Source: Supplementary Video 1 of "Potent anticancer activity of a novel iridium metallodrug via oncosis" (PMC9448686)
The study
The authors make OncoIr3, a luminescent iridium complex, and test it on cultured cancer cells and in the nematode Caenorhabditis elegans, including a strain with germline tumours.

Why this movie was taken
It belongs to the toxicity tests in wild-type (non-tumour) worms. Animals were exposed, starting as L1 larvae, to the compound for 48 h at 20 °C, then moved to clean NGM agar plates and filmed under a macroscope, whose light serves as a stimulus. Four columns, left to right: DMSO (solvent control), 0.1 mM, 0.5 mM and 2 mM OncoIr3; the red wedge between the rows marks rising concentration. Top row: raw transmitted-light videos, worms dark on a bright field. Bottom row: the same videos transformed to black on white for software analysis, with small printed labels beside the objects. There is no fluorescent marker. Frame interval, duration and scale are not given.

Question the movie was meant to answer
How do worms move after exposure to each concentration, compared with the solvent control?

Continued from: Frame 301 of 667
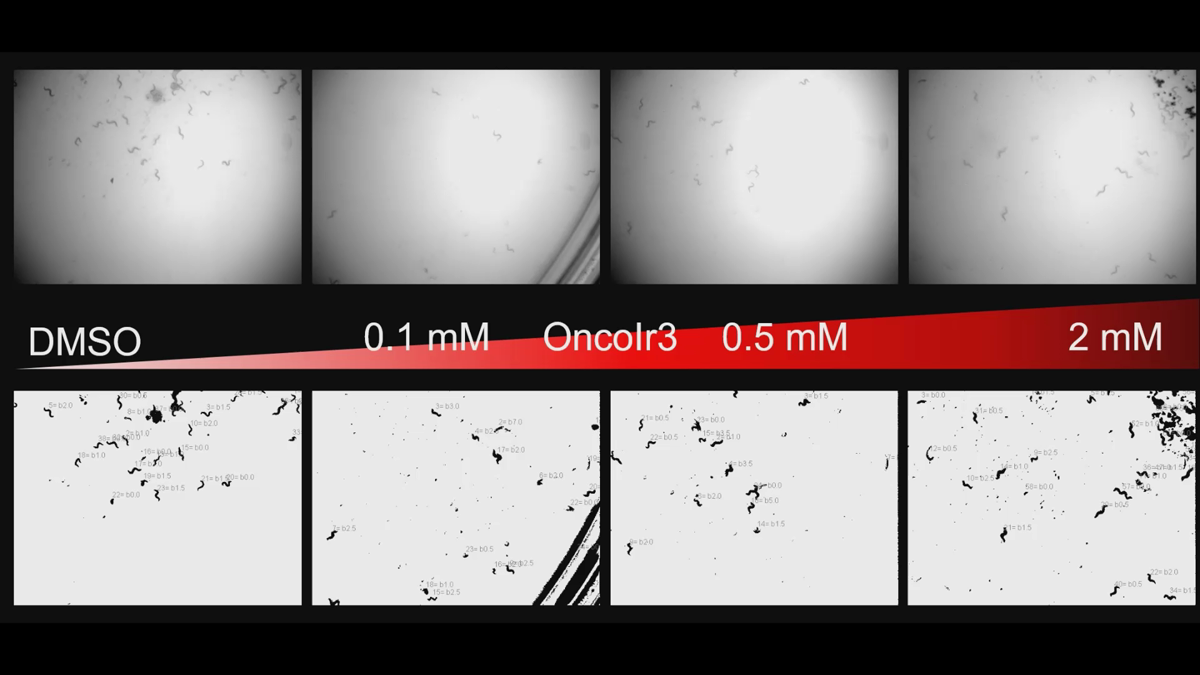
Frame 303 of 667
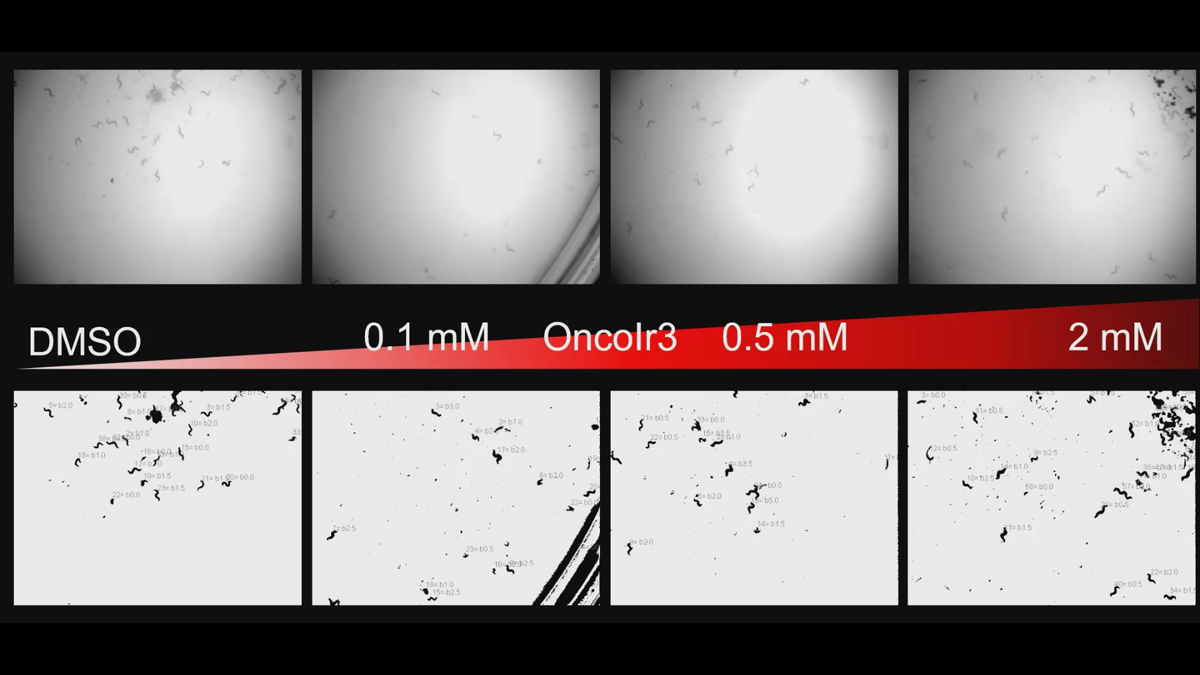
Worms in all four groups hold the same postures across these two frames because the analysis videos do not advance between them: a new picture of the animals comes only about every five frames. The bend counts are therefore unchanged at every dose, and the interval contains no new behaviour to read.

The stillness of solvent controls and treated worms alike says nothing about paralysis or dose-dependent slowing. The raw DMSO view brightens between the two frames, but its worms keep the same outlines, so no response to light can be read here.

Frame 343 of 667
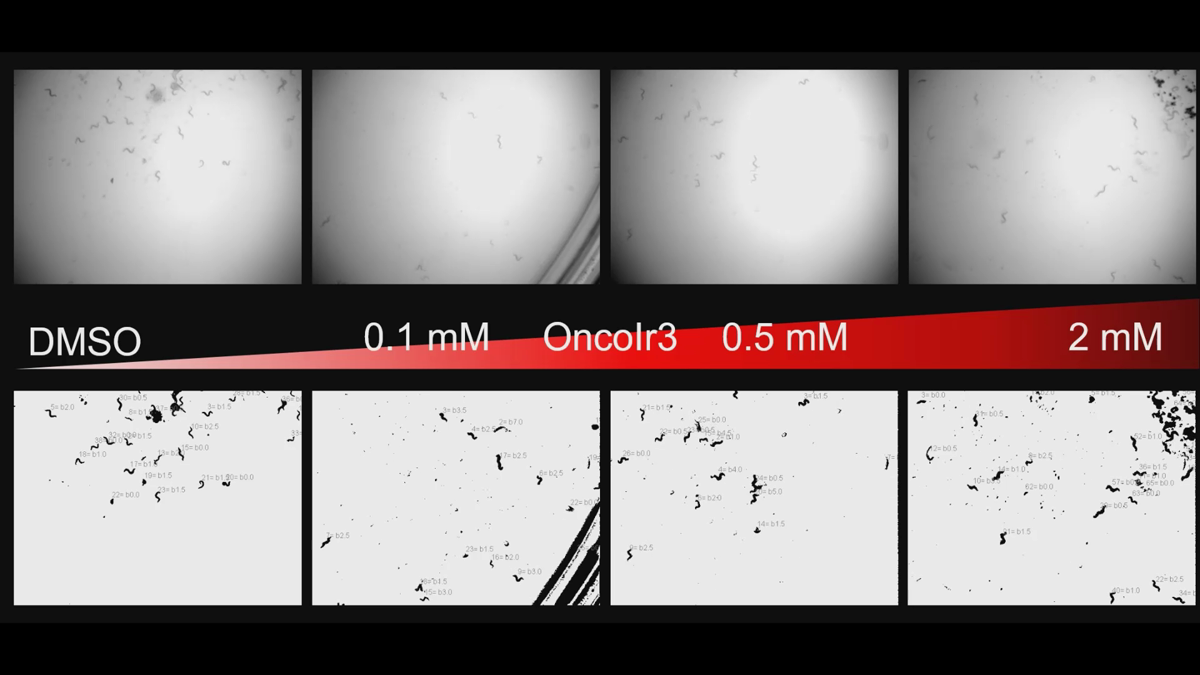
Worms in all three treated groups complete parts of a crawling cycle over this longer interval, typically advancing about half a body length, so the stillness of the previous two frames was not a stop. At 0.5 mM, an animal enters from the edge in an S-shape and is newly tracked at b0.0. Another advances and rises from b3.5 to b4.0, and a third goes from b2.0 to b2.5 while its S-shape hardly moves.

At 0.1 mM, the thick worm near the arched object unfolds from a compact bend into a longer shape, so its shortened side relaxes, and its count reaches b2.5. The coiled worm nearer the plate edge also reopens at b2.5, which completes its turn. A worm farther off crawls away from its neighbour and goes from b2.5 to b3.0. The arched object does not travel.

At 2 mM, a long merged outline resolves into two worms that crawl apart under new b0.0 labels, and another animal rises from b2.5 to b3.5, so contacts make counts underestimate bending there. DMSO worms shift less, by about a seventh of a body length. No slowing relative to controls appears, even at the top dose.

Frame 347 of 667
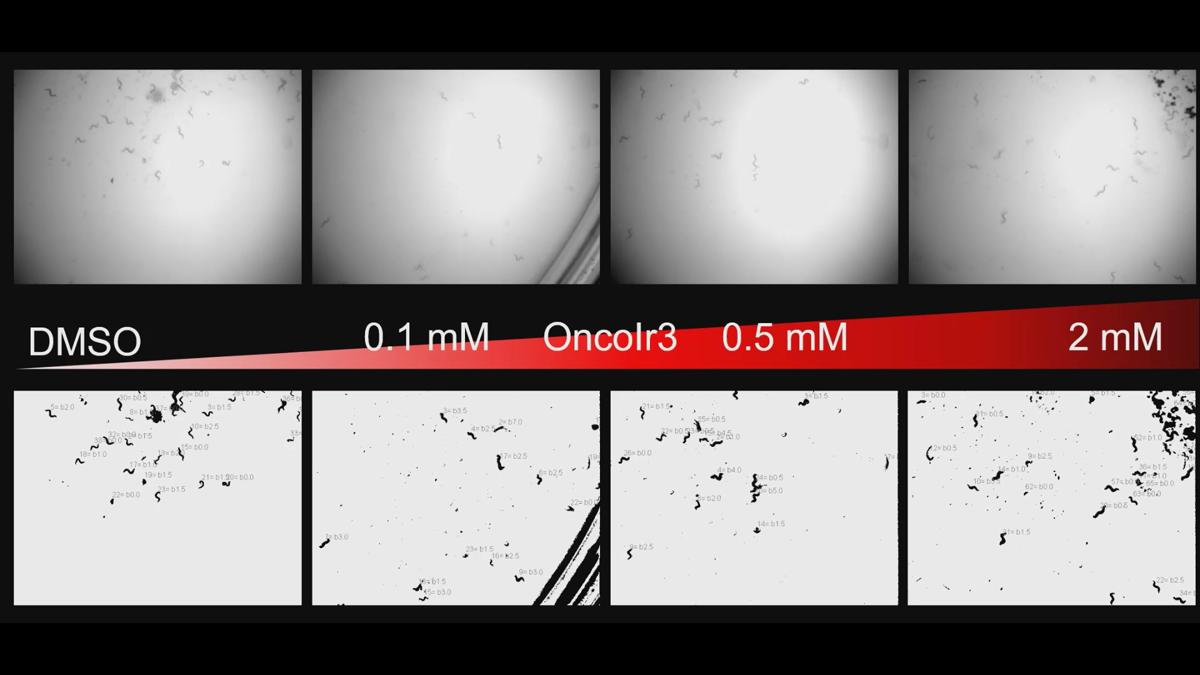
Worms at all four doses are caught within a small part of a bending cycle, and the body shifts only slightly as muscle tension changes sides. At 0.1 mM, a small slender worm away from the plate edge goes from b2.0 to b2.5 without clear travel, so that half-step is probably one small change of curvature at most, and outline noise could also produce it. At 0.5 mM, the object that goes from b0.0 to b0.5 is a frayed rod that does not behave like a worm, so its gain is probably flicker. The worm there that recently entered keeps its S-shape and has barely advanced.

DMSO and 2 mM animals hold nearly the same postures, so stillness this brief is not evidence of paralysis or dose-dependent slowing.

The arched object is still at b7.0, as at frame 293, so its rapid counting has stopped. Intermittent outline flicker remains the likelier source of its count, since no clear worm lies there in the raw video.

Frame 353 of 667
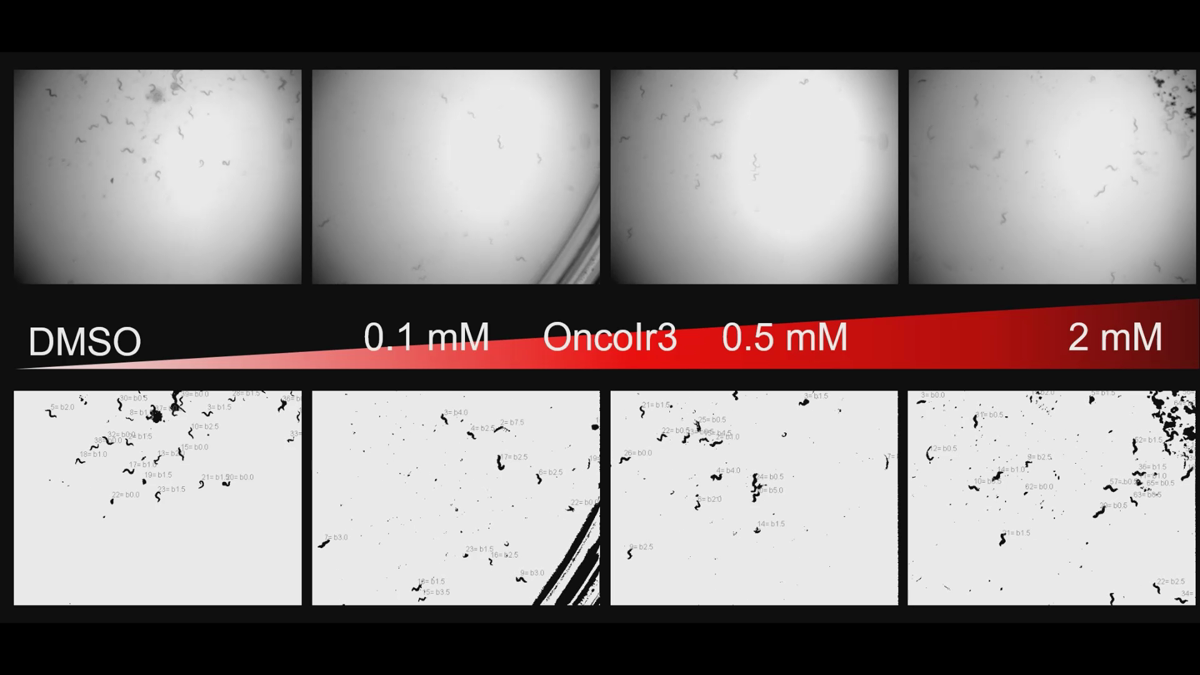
Worms in all four groups are again caught within a small fraction of a bending cycle, too little for alternating contraction of the two muscle sides to carry the body measurably. DMSO animals keep their S, C and hooked postures and their places, and their readable counts, such as b2.0 and b1.5, do not change. Worms at 0.5 mM, including the cluster, and at 2 mM are nearly as still, so this brief stillness is not a sign of drug-induced paralysis.

At 0.1 mM, one curved worm away from the plate edge goes from b3.5 to b4.0 with hardly any travel. That would fit one small switch of curvature, though a flickering outline could also give it. The object read at b7.0 rises to about b7.5, again without travelling, so its counting resumes after the pause; intermittent flicker remains more likely than crawling. The interval is too short to compare speeds between doses.

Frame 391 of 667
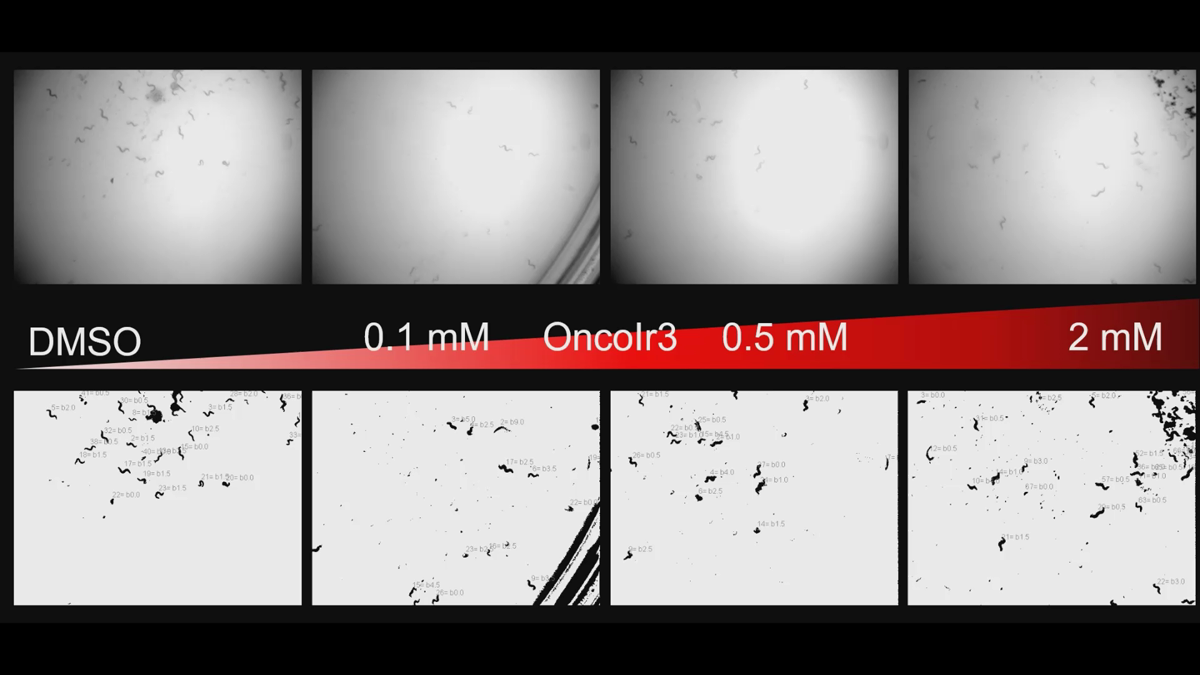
Worms at 0.1 mM now complete visible parts of the crawling cycle, showing that their motor neurons and muscle can still turn alternating contraction into travel. The curved worm that had just reached b4.0 rises to b5.0 as it advances toward its neighbour, making it likelier that the earlier half-step was real bending. The thick worm reshapes into an S without a count gain, and the slender one ahead of it swings into a new orientation, gaining a full bend. Another slips toward the field's edge. The arched object climbs to b9.0 without travelling, so flicker remains likely.

At 0.5 mM, one worm reaches b2.5 and then curls into a compact shape over a small dark speck, probably entering a deep turn. The touching cluster reshapes, with a new b0.0 label, consistent with continued movement and another tracking reset.

At 2 mM, worms typically advance about a third of a body length, one reaching b3.0. DMSO worms move about half as far, and one there has also curled into a compact shape. The greater travel of treated animals does not establish stimulation, but the top dose is no slower than solvent.

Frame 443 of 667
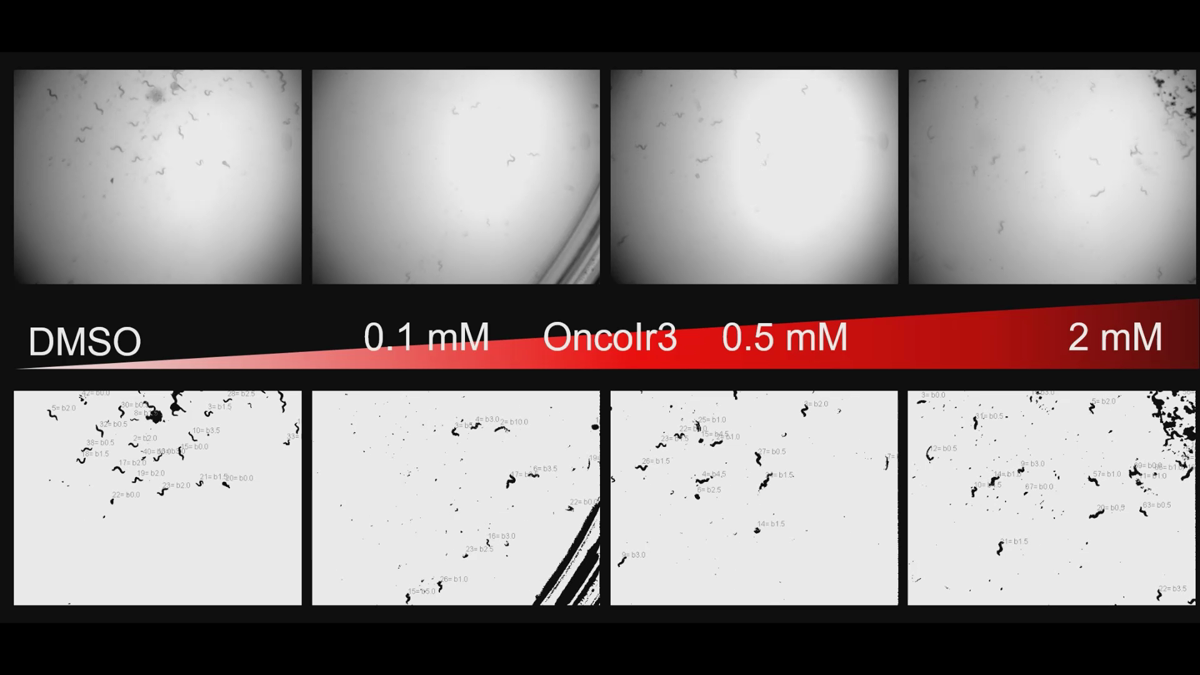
Worms at 0.1 and 0.5 mM convert alternating muscle contraction into travel and steering. At 0.5 mM, two animals that lay almost touching draw apart and their outlines separate, with counts up by about half a bend each. One neighbour advances with its S-shape from b0.5 to b1.5, and another slides toward the field's edge. At 0.1 mM, a thick worm swings gradually through roughly a right angle, and a compact one opens into an S as its count goes from b2.5 to b3.0. One worm leaves the field. The arched object reaches b10.0 without travelling.

The compact 0.5 mM worm stays coiled at b2.5 throughout, though its outline still tightens, and a speck beneath it hides detail. A slow turn, rest or impairment is possible. A DMSO worm has stayed similarly compact over the same interval, so prolonged curling is not specific to the drug.

Several DMSO worms gain about half a bend. Their typical advance, about a fifth of a body length, is smaller than the third at 2 mM, so no slowing relative to solvent appears.

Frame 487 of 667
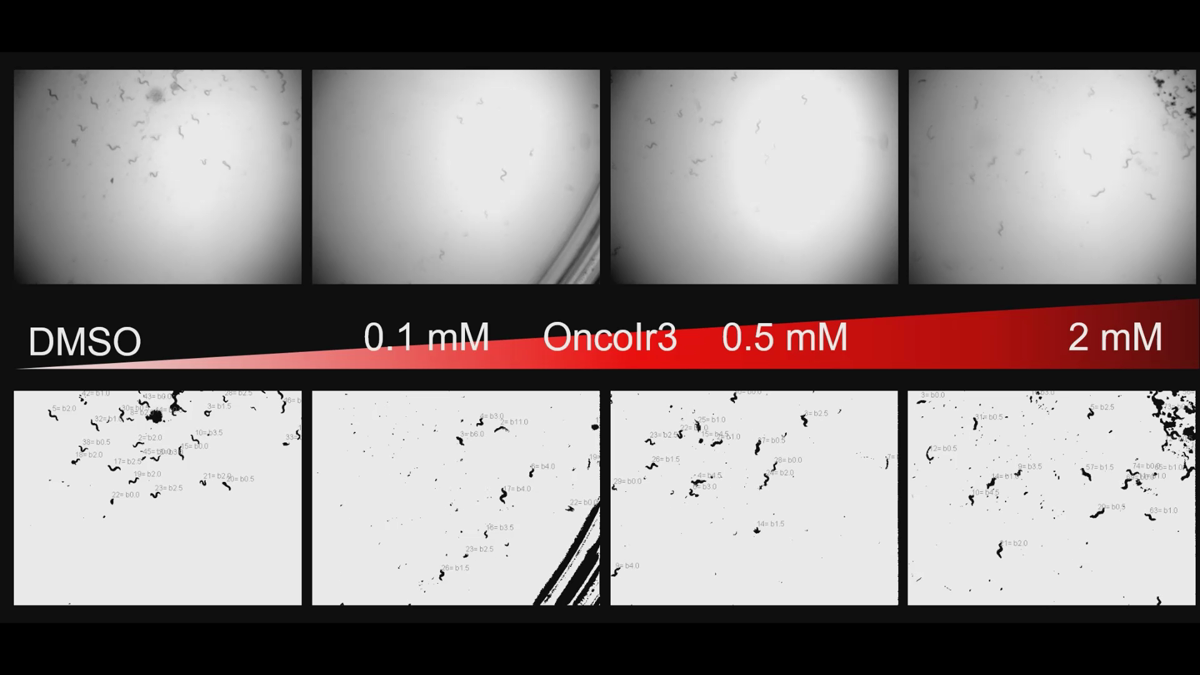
Worms at 0.5 mM show that a long-held compact posture is reversible. The animal at b2.5 lengthens into an open, bent shape, reaches b3.0 and ends up against its neighbour. Its contracted muscle can therefore still relax, so the impairment I considered at frame 443 now looks less likely than a pause or slow turn, though the pause has no proven cause. Nearby, two worms outlined as one body separate, and the new b0.0 label is a tracking reset. Another crawls toward the edge of the field, going from b3.0 to b4.0.

At 0.1 mM, the thick worm keeps steering until its body lies across its former heading, while the slender one ahead pulls away, adding about half a bend. A worm leaves the field. The arched object reaches b11.0 without travelling.

At 2 mM, several animals gain about half a bend with small shifts, as do several DMSO controls. Motor output thus persists at the top dose, without clear graded slowing.

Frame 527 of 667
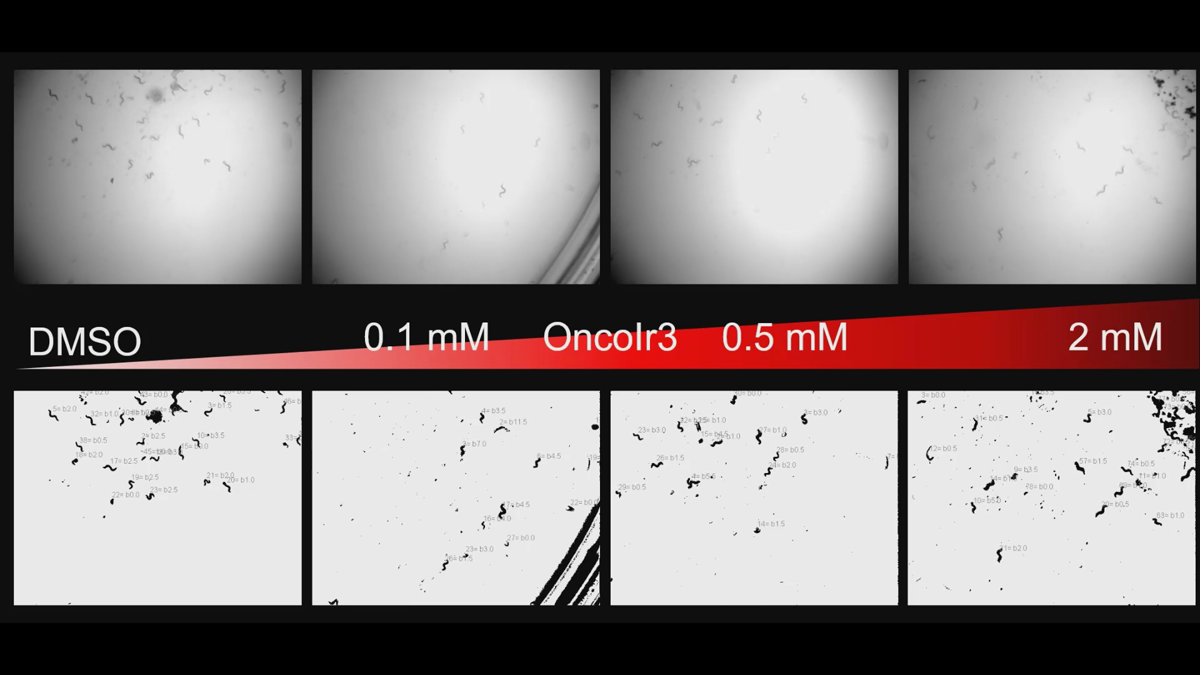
Worms at 0.1 mM sustain the travelling wave in several animals at once, so alternating muscle contraction is still being converted into thrust well into the recording. The thick worm that had been steering now advances steadily by nearly a body length with its S-bends moving along it (b4.0 to b4.5), as a slender worm approaches it. Another crawls forward from b6.0 to b7.0, and a third advances while adding about half a bend. The arched object gains only half a bend, again without travelling.

At 0.5 mM, one worm crawls out at the field's edge, another slides along from b2.5 to b3.0, and a third continues entering, rising from b0.0 to b0.5. The worm that had reopened from its compact posture crawls onto its neighbour, and their outlines merge; its b3.0 label disappears while the neighbour reaches b5.5, and the shared count no longer measures one animal.

Some 2 mM worms shift and rebend, adding about half a bend to one bend, and several DMSO controls gain about half. No loss of movement relative to controls is evident.

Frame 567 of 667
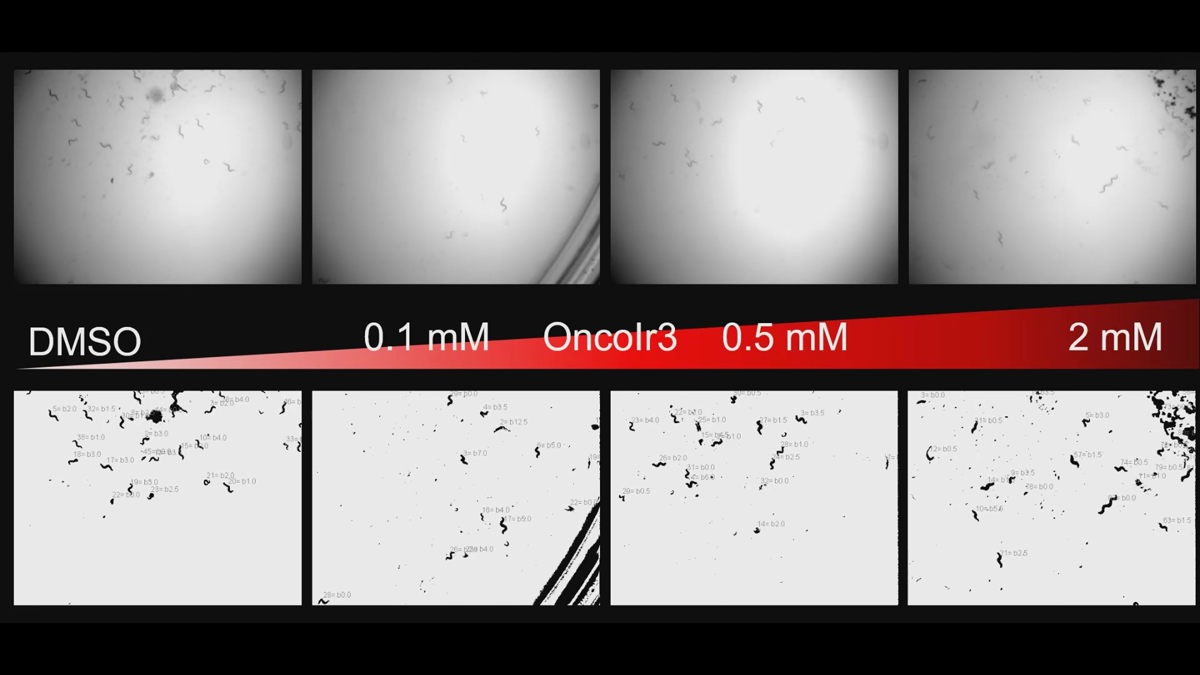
Worms at 2 mM still propel and reposition themselves, so the motor neurons and muscle there can produce coordinated movement late in the recording. One worm crawls up to another that lies nearly in line with it, touches it end to end and begins to slide over it, so the two form one long, wavy outline. The b0.0 label there is another contact-related tracking reset. A separate worm advances while its count goes from b2.0 to b2.5.

At 0.1 mM, the thick worm keeps advancing, reaching about b5.0, and the slender worm that had approached it is again distinct. Farther from the plate edge, a worm crawls up to a small stationary object whose own label has drifted to b4.0 without any travel, so that count is not a worm's. Another worm shortens from an S into a tight bend, probably a turn or pause. The arched object gains another bend without travelling.

At 0.5 mM, the merged pair begins to resolve, and one member returns as b0.0, supporting the earlier view that its count was lost through contact, not inactivity. Another worm gains a full bend. DMSO worms mainly rebend nearly in place, so no slowing relative to controls is evident.

